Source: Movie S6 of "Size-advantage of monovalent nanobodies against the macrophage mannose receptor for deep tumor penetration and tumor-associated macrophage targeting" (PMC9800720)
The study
The authors inject mice with fluorescent nanobodies (small single-domain antibodies) against the macrophage mannose receptor (MMR, CD206), in monovalent or bivalent form, and use live microscopy to follow them in the blood and tissue of liver, healthy muscle and tumours.

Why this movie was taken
It is the healthy-muscle recording for the combined treatment. An anaesthetised C57Bl/6 mouse received 32 nmol of unlabelled bivalent anti-MMR nanobody i.p., and 1 h later 2 nmol of Cy5-labelled monovalent anti-MMR nanobody i.v., about 20 s after filming started. Single panel: exposed hind leg muscle, two-photon Z-stacks over time. FITC-dextran (2000 kDa; green) marks blood vessels; the Cy5 nanobody is presumably red (colour not stated), so overlap would look yellow to orange. About 17.8 s per stack; printed clock (min:s) 00:00 to 11:34. Scale bar 100 µm. Other movies show muscle with either labelled nanobody alone.

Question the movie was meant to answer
After pre-treatment with unlabelled bivalent nanobody, how does the labelled monovalent nanobody signal change over time in the vessels of healthy muscle, and does it label any cells in the tissue?

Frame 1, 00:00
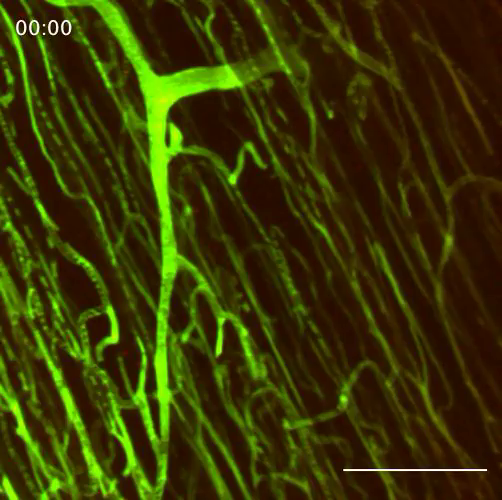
Skeletal muscle is fed by a dense capillary bed running parallel to its fibres. Here the fibres are the unlabelled lanes between capillaries, and a larger branching vessel, arteriole or venule (flow direction is not evident), connects with this network. The 2000 kDa FITC-dextran is too large to cross healthy endothelium readily, so it outlines the plasma. Red cells exclude it, and the dark gaps that bead many capillaries are probably these cells passing or caught mid-scan.

A monovalent nanobody is only about 15 kDa, so it should leak through the capillary wall into the interstitium while the kidneys filter it from the blood. Its target, MMR, is known from other work on most resident macrophages of uninjured muscle (PMC9629833) and, abundantly, on liver sinusoidal endothelium. The unlabelled bivalent dose, sixteen-fold larger in moles and given an hour earlier, presumably occupies accessible MMR; in mice, an excess of bivalent nanobody strongly cuts uptake of the monovalent form in liver and other normal organs (PMC8132149). The experiment asks how long the tracer then stays in muscle vessels, and whether any muscle macrophages still have free receptor to bind it.

This is the baseline, about 20 s before the stated injection. Dextran is confined to sharply bounded vessels, so the barrier looks intact and the bed filled with plasma. The Cy5 channel shows a low background and a faint copy of the vessels that scales with dextran, so it is bleed-through and not tracer; no distinct cell is labelled. The bivalent nanobody itself is invisible.

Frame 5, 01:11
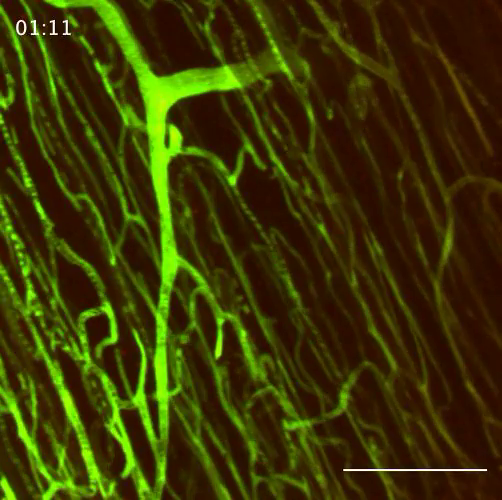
The muscle microcirculation keeps flowing with its barrier intact, but the Cy5 nanobody has not visibly arrived. By the stated schedule the injection was about 50 s ago, and a mouse's blood normally circulates within several seconds, so tracer in the plasma should already have reached this bed. Yet the Cy5 channel still shows only the faint dextran bleed-through of the baseline, in the large vessel and the capillaries alike. The study's two other healthy-muscle recordings, made without pre-treatment, are equally tracer-free at this clock time. A delay between clock and injection that belongs to the procedure is therefore the likeliest explanation. Receptor blockade is a poor one, since it should leave more free tracer in blood.

Red-cell gaps change pattern from stack to stack in many capillaries, consistent with continuing flow, and some segments look more continuously plasma-filled, though slight tissue motion could contribute. Dextran stays within the vessels. A tiny Cy5-channel speck between fibres was present before injection, so it is not nanobody binding.

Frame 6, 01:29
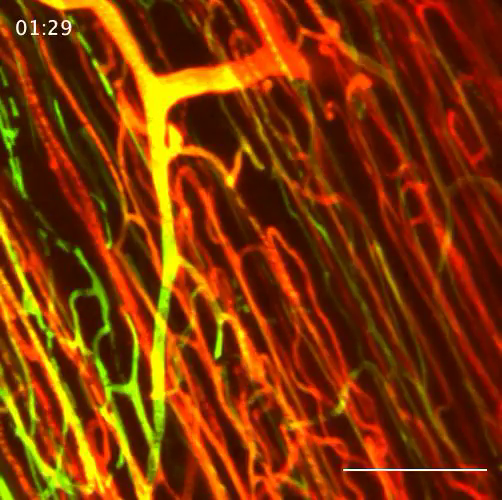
The nanobody bolus has now reached the muscle, sweeping through arteriole-sized and capillary vessels within one stack. Cy5 rises abruptly along the large branching vessel and most capillaries, including loops where dextran was barely visible. The two muscle recordings without pre-treatment fill in the same interval, so the arrival time reflects the injection schedule and says nothing about blockade.

In the same stack the muscle beside the lower large vessel shifts by roughly 5–6 µm while the rest of the field holds still, and the capillary bed on that side changes character. Its lively beading with red cells gives way to short dextran-filled fragments that carry almost no Cy5, next to strongly filled neighbours. A local twitch or handling movement at injection could have slowed these capillaries or moved them partly out of the imaged depth. Each depth is also scanned at a different moment, so some vessels may have been imaged before arrival; the abrupt steps along the large vessel fit this, so flow direction cannot be read from them.

The fibre lanes stay much darker than the vessels, so the tracer is still essentially intravascular. No separate labelled cell stands out; the rounded Cy5 spots near the upper vessel look like capillary bends. This first-pass plasma signal says nothing yet about MMR binding.

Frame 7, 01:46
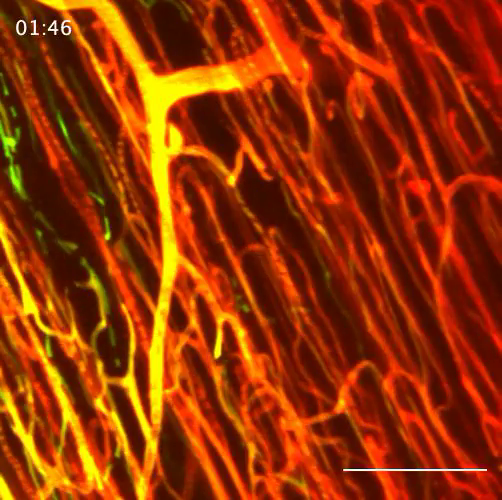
The nanobody is now mixing through nearly all of the perfused plasma. The lower large vessel and the branched capillaries beside it, which held mostly dextran at 01:29, now carry Cy5. The arching vessel and its converging branches on the opposite side have filled too. Being wider than capillaries and filling after many of them, these late vessels could be draining venules, though depth-by-depth scanning still limits that reading. Several early-filled capillary loops have meanwhile dimmed, probably because the concentrated first pass is giving way to diluted, recirculating tracer.

A few broken capillary segments left of the large vessel still hold dextran without Cy5. Their persistence over two stacks makes scan timing alone a poor explanation; very slow or stalled flow, trapping older plasma between red cells, is more likely.

The fibre lanes look slightly brighter in Cy5 in places, but out-of-focus vessel light could cause this, so leakage is unproven. No discrete cell labelling is evident.

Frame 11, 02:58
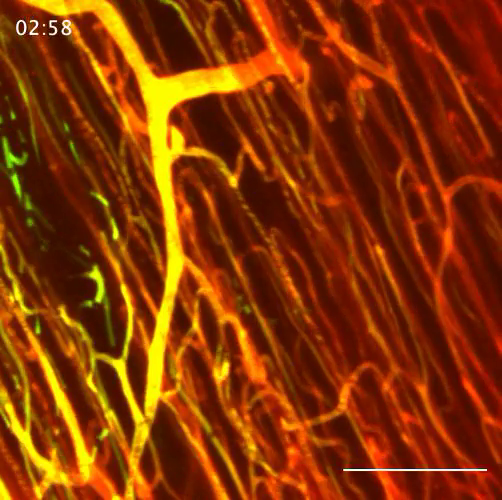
The nanobody is now leaving its early plasma peak. Cy5 fades stepwise in most capillaries, to about three-quarters of the 01:46 level, while dextran persists there, so many shift from tracer-dominated to mixed signal. Because dextran shares the same plasma, this relative loss points to falling nanobody concentration rather than reduced perfusion. Mixing through the blood volume, escape into interstitium and kidney filtration probably all contribute; blocked receptor sites would not prevent these losses. The large vessel still carries strong signal from both, but its saturated overlap could hide a modest fall.

The capillary cluster left of the large vessel is the exception: it keeps losing dextran-filled length, and its broken segments remain tracer-poor more than a minute later, supporting stalled or very slow flow. The loop joining that cluster to the neighbouring fork was Cy5-tinted at 01:46 but lost the tint within one stack while its dextran brightened. That is probably too fast for leakage alone; exchange of plasma or a small depth shift is likelier. The tissue there shifts again, by about 3 µm, just before 02:58, so part of the vessel loss may be movement out of the imaged depth, and newly appearing or vanishing branches are not remodelling.

The fibre lanes keep a steady, diffuse Cy5 haze as the capillaries dim, compatible with some leakage but not proof. No discrete labelled cell is evident.

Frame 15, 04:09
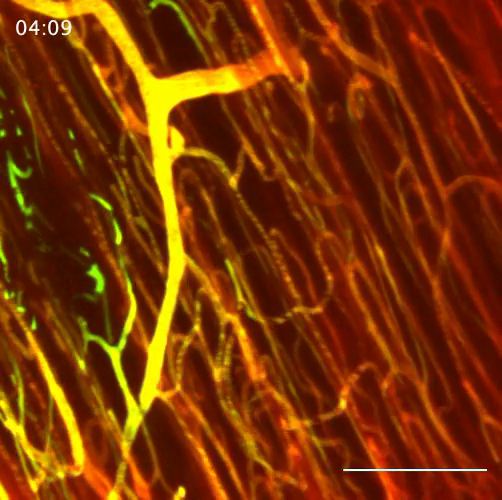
The nanobody continues to leave the plasma; by 04:09 the capillaries keep about 60% of their 01:46 Cy5 rise. The forked vessel joining the lower large vessel turns dextran-dominated over these stacks, yet its Cy5 falls no faster than in other capillaries. Its dextran signal brightens meanwhile, so the changed balance need not mean special tracer loss. The fork may hold more cell-free plasma now, or may have moved nearer the imaging surface as the tissue shifted. Its neighbour, the large vessel, stays strong in both signals, but saturation hides any decline there and prevents a fair comparison between the two.

The fork borders the stalled dextran-only segments, which remain essentially tracer-free, so sluggish flow in the fork is possible but not shown.

Most other capillaries dim gently, and shifting red-cell gaps indicate continued flow. The beaded central loop probably came into view through tissue movement, since it appears abruptly and complete. The fibre-lane haze neither rises nor follows the capillaries down. Out-of-focus vessel light alone should have fallen with them, so some tracer has probably entered the interstitium, where return to blood or lymph may limit build-up. No discrete labelled cell appears.

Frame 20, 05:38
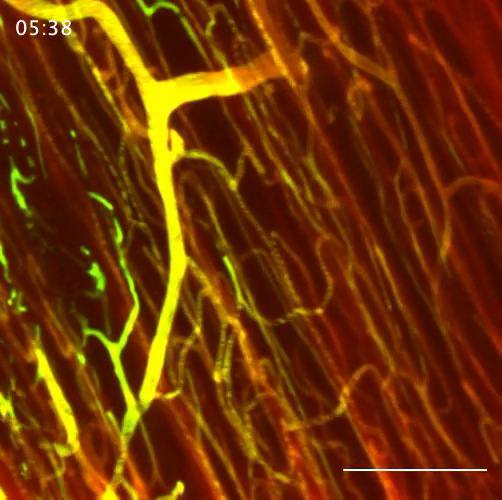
The nanobody is still leaving the circulation, now as a slow decline with no abrupt steps. Capillaries beside the large vessel drift further toward dextran-dominated signal, while dextran stays sharply confined and changing red-cell gaps indicate continued flow. The arching vessel also loses Cy5 relative to dextran. Its upper end and converging branches drop out of view as tissue shifts, so they need not have closed. Capillaries on the far side look more Cy5-rich, but if they lie deeper, weaker FITC detection could contribute.

The fork keeps losing Cy5 at about the pace of the other capillaries and still holds a substantial share of its early tracer; its strong dextran makes it look emptier than it is. Just past its junction, the large vessel also looks tracer-poorer than before the junction, which would fit the fork draining into it as a tributary; overlap and depth leave this tentative.

The stalled segments keep their shapes and remain tracer-free, so little nanobody has entered by flow or diffusion. Interstitial haze declines much less than the capillary signal, which fits some leaked tracer, and no discrete cell retains Cy5 as plasma fades, giving no visible sign of macrophage binding.

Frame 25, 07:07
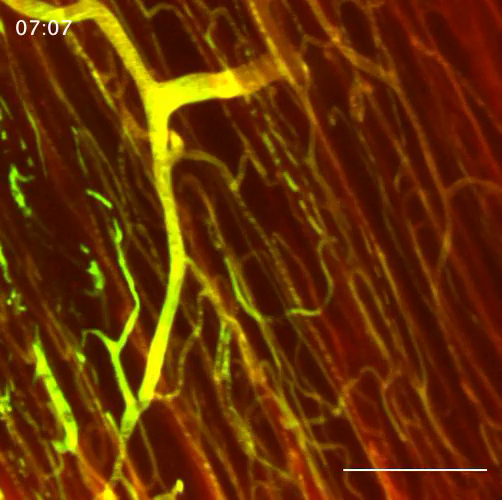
The plasma keeps losing nanobody slowly, while capillary flow becomes more uneven from place to place. The clearest change is in the wide capillary at the edge of the slow-flow area: between 05:38 and 06:13 it goes from strong mixed signal to dextran-dominated plasma interrupted by dark gaps, and its far end grows blunt, as if flow there were slowing. In the capillaries between the large vessel and the far side, long plasma segments separated by dark gaps appear by 06:49 and persist at 07:07, probably trains of red cells moving slowly or unevenly. The central loop changes from beaded to nearly continuous, dextran-dominated plasma at 07:07, because fewer red cells pass through it or because flow there is failing. A dextran-rich capillary near the upper vessel returns to a mixed signal, so such shifts partly reflect which plasma is passing.

The large vessel finally looks less saturated, with mottling that probably reflects red cells. Its midsection dims in both channels at 07:07, so a depth shift or more red cells could contribute alongside nanobody loss.

The stalled segments remain fixed and tracer-poor. A Cy5-rich spot beside the large vessel at 05:56 also carries dextran and soon fades, so it is probably a capillary bend and no evidence of macrophage binding. Interstitial haze does not rise.

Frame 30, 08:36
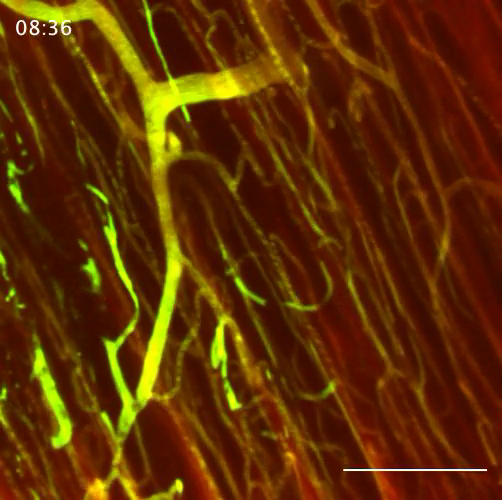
Blood flow is becoming patchier, and several capillaries that were still perfused now seem to stall. Beside the large vessel, a capillary pair beaded with red-cell gaps becomes a nearly solid, dextran-rich column at 07:25, and its blunt end settles by about 08:18. The central loop splits into two fixed segments, so its continuous plasma at 07:07 was probably the start of stasis. A thin capillary crossing the upper large vessel fills with dextran-rich plasma, lengthens until about 07:42–08:00, then stops, probably a plasma column creeping in ahead of a blockage. The wide capillary in the slow-flow area also ends as a blunt column whose gaps stay fixed from about 08:18.

These columns are dextran-rich to different degrees. The crossing capillary holds almost no tracer, as if filled with older plasma. The pair lost much of its Cy5 relative to dextran by 07:07, before it stopped, and changes little once still. Faster escape of tracer from standing plasma is therefore not evident; inflow of tracer-poor, red-cell-poor plasma fits better. Several changes fall within the 07:25 stack, when the central tissue also shifts by about 2 µm, so movement may have altered flow or the imaged depth.

The fork's thin side arm drops from view, leaving a stump. The large vessel's midsection stays dim, and its lower part looks less tracer-rich. Interstitial haze does not build up, and no discrete cell gains Cy5.

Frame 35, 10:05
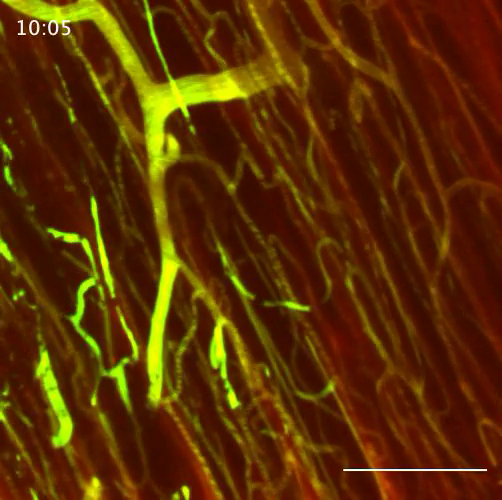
Plasma in the slow-flow region stays tracer-poor, while a change there exposes more of its network. A tortuous dextran-rich capillary appears from 09:11 and by 09:47 joins the fork. Its course and junction match the loop that linked a red-cell-beaded capillary to the fork in the opening stacks, so it is probably that vessel coming back into view, still with little tracer after many minutes. The fork's side arm, out of sight since about 08:00, reappears joined to it, so it had probably left the imaged depth. The fork's kink moves along the fibre axis, and its outflow drops from view as the large vessel becomes blunt-ended. Local tissue sliding of about 5 µm, back against its earlier drift, and a depth shift explain most of this better than new perfusion or remodelling.

Below its side branch, the large vessel turns more uniform and dextran-rich, with dark gaps at its tip. Flow may be stalling there, but a truncated view could look similar.

Elsewhere, part of the central loop fades and a mixed-signal hook returns beside a short dextran-rich segment, so stasis there may be partial or reversible. The beaded pair's column stays fixed. Interstitial haze does not build up, and no discrete cell retains Cy5.

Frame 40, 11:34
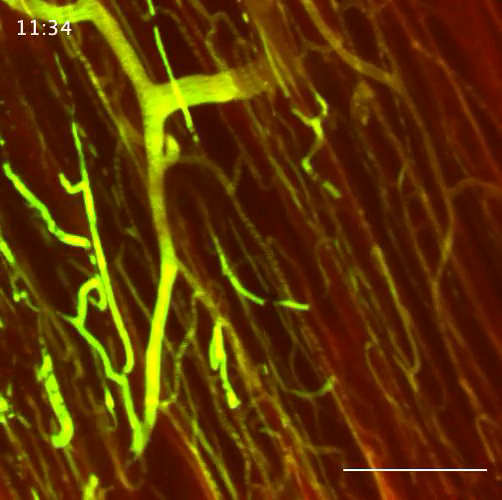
Plasma now fills the slow-flow network more continuously, and its tortuous capillary still carries little tracer for its dextran. By 10:58 the fork and tortuous capillary look fuller and rejoin the tapering large vessel, so its blunt end at 10:05 was probably a truncated view rather than evidence of stalling. The abrupt, shared return favours tissue movement, but the adjacent straight capillary loses its last gaps only by 11:16, suggesting that red cells moved on there. That straight capillary has about the same tracer-to-dextran balance as the large vessel, so some of this network still exchanges plasma with the circulation.

Across the muscle, near the upper side branch, a mixed-signal capillary appears at 10:58, turns dextran-rich and is in pieces by 11:34. Local stasis may be spreading, although depth shift could contribute. The beaded pair's column stays fixed; by now flowing neighbours have declined to its tracer balance, as if it had trapped its nanobody when it stopped.

Most capillaries end with about a quarter of their peak Cy5 rise, so some nanobody still circulates. The fibre-lane haze has fallen far less, which points to some tracer in the interstitium. No discrete cell retains Cy5. In the muscle recording of monovalent nanobody alone, discrete cells beside vessels stand out from about 03:33 and stay labelled to the end, so their absence here fits occupied macrophage MMR, although each recording is one field in one animal.

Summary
Blood reaches muscle fibres through parallel capillaries linked to larger vessels. The very large dextran stays in plasma, whereas the small nanobody can leave through capillary walls and kidney filtration.

At 00:00 the vessels carried dextran and only its faint bleed-through in Cy5. Tracer was still not visible at 01:11, then swept through the bed at 01:29. The other muscle recordings fill in the same interval, so this lag belongs to the procedure. By 01:46 tracer filled nearly all perfused vessels. It fell to about 60% of that level by 04:09, just under half by 05:38 and about a quarter by 11:34. Dextran stayed confined and persisted in most vessels, so the fall mainly reflects tracer loss.

As the bolus arrived, the tissue beside the lower large vessel shifted by several micrometres, and a capillary cluster there changed from beaded flow to fixed, mostly tracer-free fragments. By 08:36 more capillaries had become fixed, dextran-rich columns, and this patchiness persisted. Tissue and depth shifts explain some vessels appearing or vanishing, including a loop that returned after 09:11.

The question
After pre-treatment, monovalent nanobody rises abruptly in muscle vessels (01:29–01:46), falls quickly at first, then ever more slowly, and remains detectable at 11:34. Saturation in the large vessel hides its early decline, so the capillaries show the fall best. No discrete tissue cell visibly retains Cy5 as plasma fades.

The recording of monovalent nanobody alone shows discrete labelled cells beside vessels from about 03:33, retained to the end; the bivalent recording shows some later. Their absence here therefore supports occupied macrophage MMR, but with one field per animal it does not prove it, and weak or hidden binding could be missed. Capillary tracer without pre-treatment falls to about 40% by 05:38 and a fifth by 11:34, only slightly faster than here. Saturation and separate animals leave it open whether pre-treatment prolonged circulation in muscle.

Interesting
1. Capillary stasis appears to spread. One cluster breaks up at 01:29, and fixed, dextran-rich columns accumulate by 08:36 and persist to 11:34. Both steps coincide with small tissue shifts, so movement or compression may have slowed flow; surgical exposure, laser damage or dextran-induced red-cell aggregation are alternatives. Stasis is fairly likely, its cause unknown. Line scans of red-cell speed, with lower laser dose or another plasma marker, would test it.

2. Stalled plasma seems to keep the tracer balance it stopped with. The capillary pair beside the large vessel became tracer-poor before it froze, then hardly changed while flowing neighbours fell to its level, and the crossing capillary held almost none. Inflow of old plasma is likelier than rapid local escape through the wall, with moderate confidence. Single-capillary Cy5/FITC ratios at fixed depth, with a larger inert Cy5 protein as control, would test this.

3. Fibre lanes gain a faint Cy5 haze with the bolus and keep roughly three-quarters of it while capillary Cy5 falls to about a quarter. Out-of-focus vessel light should have fallen in step, so some leakage, balanced by return to blood or lymph, is fairly likely. Depth-corrected imaging with a non-binding nanobody, then sectioned tissue, would help.

